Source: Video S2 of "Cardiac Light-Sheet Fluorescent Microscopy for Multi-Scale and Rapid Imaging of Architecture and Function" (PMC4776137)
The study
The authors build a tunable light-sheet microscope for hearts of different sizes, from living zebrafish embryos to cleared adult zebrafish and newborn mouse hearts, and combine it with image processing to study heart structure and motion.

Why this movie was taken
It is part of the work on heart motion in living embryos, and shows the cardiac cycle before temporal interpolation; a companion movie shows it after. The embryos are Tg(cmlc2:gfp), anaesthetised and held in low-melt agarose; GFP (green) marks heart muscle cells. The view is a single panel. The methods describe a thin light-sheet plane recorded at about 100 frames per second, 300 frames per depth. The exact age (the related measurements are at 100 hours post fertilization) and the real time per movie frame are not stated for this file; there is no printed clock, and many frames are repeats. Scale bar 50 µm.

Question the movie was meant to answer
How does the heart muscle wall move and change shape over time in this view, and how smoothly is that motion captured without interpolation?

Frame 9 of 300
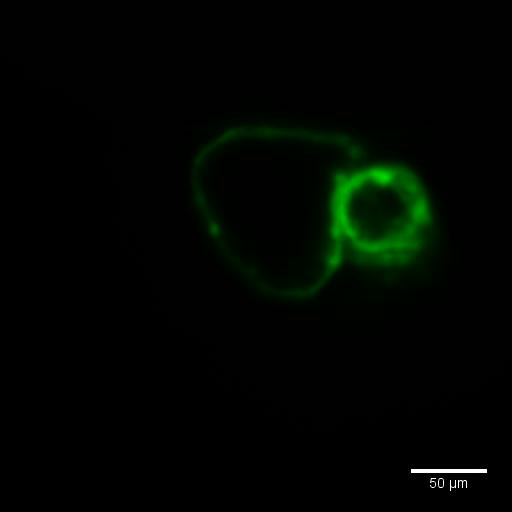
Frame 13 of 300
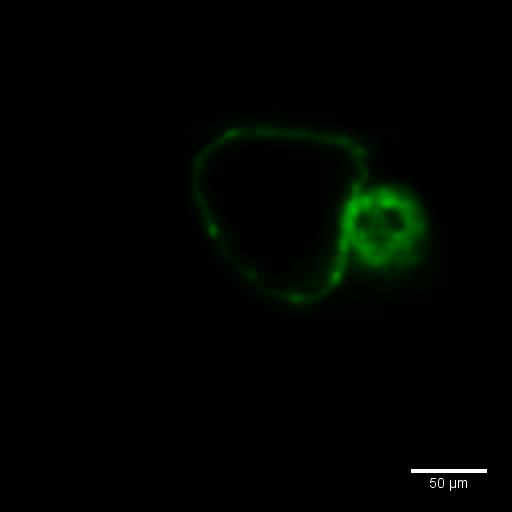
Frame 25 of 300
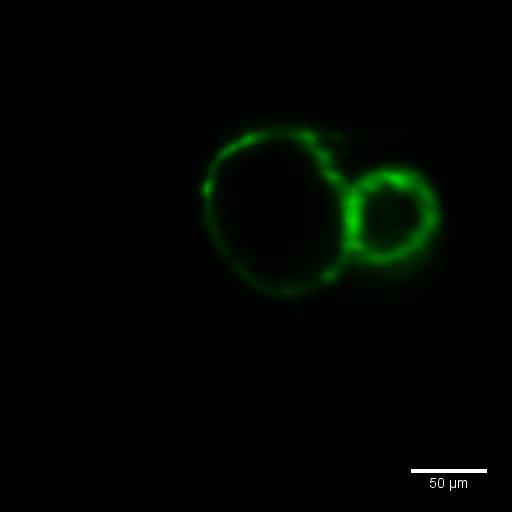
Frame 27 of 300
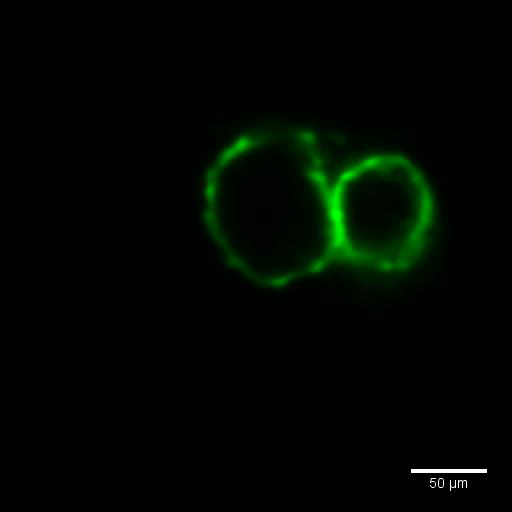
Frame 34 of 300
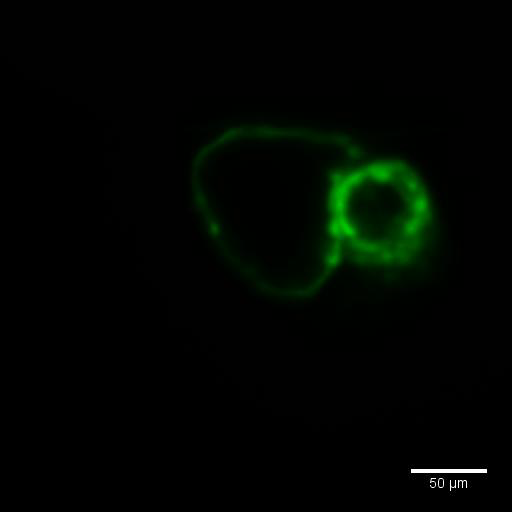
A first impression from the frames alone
The ventricle starts to re-expand before the atrium visibly shortens. Seen: after its smallest size, the ventricular ring lengthens and its lumen opens slightly while the atrium is still distended. The notes put the gain at about 3-12% of the smallest sliced area, in every beat followed. Established: embryonic ventricular filling is usually credited mainly to atrial contraction. Inference: shortened muscle, or material around it, may store elastic energy and release it as early recoil, giving a brief passive filling phase. A change of ring shape or a shift of the plane could mimic this, because the ventricle also tilts through the sheet.

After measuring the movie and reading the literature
Ventricle slice widens slightly before the atrium shrinks
In one larval zebrafish heart the sliced ventricle widens by about 4-5% in nearly every one of 11 beats while the sliced atrium is still filling, but this is only about 3% of its full expansion, it depends on where the edge is drawn how early it starts, and nothing shows that blood enters or that elastic recoil drives it.

Does the larval ventricle start to re-expand before the atrium squeezes? In this one heart slice, slightly. What could not be tested comes first: volume, pressure, valve opening and stored elastic energy are not in the data, so the recoil idea remains untested.

I traced both chambers in 300 frames and aligned eleven beats on atrial contraction. From the middle of the resting phase to just before the atrium shrinks (about frames 18-22), the ventricular outline grew 4-5%. Six further ways of drawing the edge agreed: 11 of 11 beats in five, 9 of 11 in the sixth. The atrial slice meanwhile was not just distended but still growing. Measured from earlier in the minimum the gain is not secure: +4.0% in 10 of 11 beats with the first method, but +4.9% to -1.7% with the others. The gain is at most about 3% of full expansion; the rest comes as the atrium shrinks.

The ring also moves about 10 um and changes brightness in this window, and its long axis grows while its short axis does not change significantly. In a 3D rendering, apparently of the same heart, the upper bulb swings outward while the lower body keeps its width. A shifting slice could explain part of the gain.

S1, another view with labelled blood, is the best independent test. Ventricular outline grew about 3% at the first step after minimum in 21-23 of 23 beats, and in 17-20 beats the upper-left atrial wall had not yet moved in. By the next step the gain was about 13%, but that wall had moved in in 13-14 of 23. Red signal in the ventricle rose in 1 and then 0 of 23 beats, and jumped fourfold with the jet. Residual blood leaving the region, coarse sampling and colour synchronization limit this test.

The best account (about 60%) is ordinary relaxation with slight widening plus displacement through the sheet. Atrial contraction starting outside the plane is a real rival, because the robust gain coincides with a last bulge of the atrial slice. Blood-filling recoil is unlikely but not excluded.

The source paper plots volume without atrial timing (Fig. 3b) and shows these phases uncommented (Fig. S5a); Figs 1, S2 and S7 are methods. The nearest paper opened, PMC8771564, says that in caffeine-slowed larval hearts the ventricle widened little until atrial contraction. What is left is a small beat-counted value. Phase-matched 3D volume with blood flow, with the atrium silenced, would decide.

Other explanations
1. Elastic recoil with real early filling (about 10%). For: lumen index rises 11/11; S1 outline grows in 21-23 of 23 beats before red entry. Against: small in S2; red rise in 0-1 of 23 S1 beats; recoil not separable from loss of active tension.
2. Shape change or plane shift only, no volume change (about 17%). For: long axis grows 11/11, short axis does not; 10 um travel; signal change; S4 lower body flat. Against: S1 outline also grows.
3. Atrial contraction already begun outside the plane, which bulges the atrial slice and pushes or fills the ventricle (about 13%). For: the robust S2 gain (mid to late) coincides with an extra 2.1% bulge of the atrial slice; by the second S1 step the upper-left atrial wall has moved in in 13-14 of 23 beats although the whole atrial outline has not fallen (23/23). Against: at the first S1 step that wall has not moved in in 17-20 of 23 beats; S4 frame 17 shows no clear brightening or narrowing at the atrial top.
4. Edge or noise artefact: excluded for mid to late (six extra edge definitions agree); NOT excluded for the early-to-late gain.

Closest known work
Nearest: PMC8771564 (opened at keyword passages), calcium and contraction in zebrafish larvae. In caffeine-slowed hearts ventricular diameter 'did not increase much until the onset of atrial contraction'; atrial contraction is called the main determinant of filling. Same: little widening before the atrium. Left as new: a beat-counted size for the small early change in an undrugged heart slice, and its presence in a second view without red-cell entry.
PMC5679653 (opened passages): 4-D light-sheet ventricular volume curves, including a weak-atrium mutant; the passages read give no pre-atrial gain.
PMC3751826 (opened passages): forward atrioventricular flow tied to atrial systole; no separate early phase in the passages read.
Ten searches (open-access titles and abstracts only) found no exact match, mostly mammalian papers.

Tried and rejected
Early-to-late gain as the headline: dropped after six extra edge definitions gave -1.7 to +4.9%. Wall-ridge tracing: follows internal bright material. Gain from each beat's smallest single frame: biased upward. S1 filled silhouettes: unstable. S1 alignment on red entry: jitters, two late beats gave no gain; minimum-based alignment used, which itself favours a rise after the minimum by selection, though 3% and 13% steps exceed the 0.1% spread of the minima. S4 bulb area (+10.7%): bulb moves into the fixed box. S3 not used.

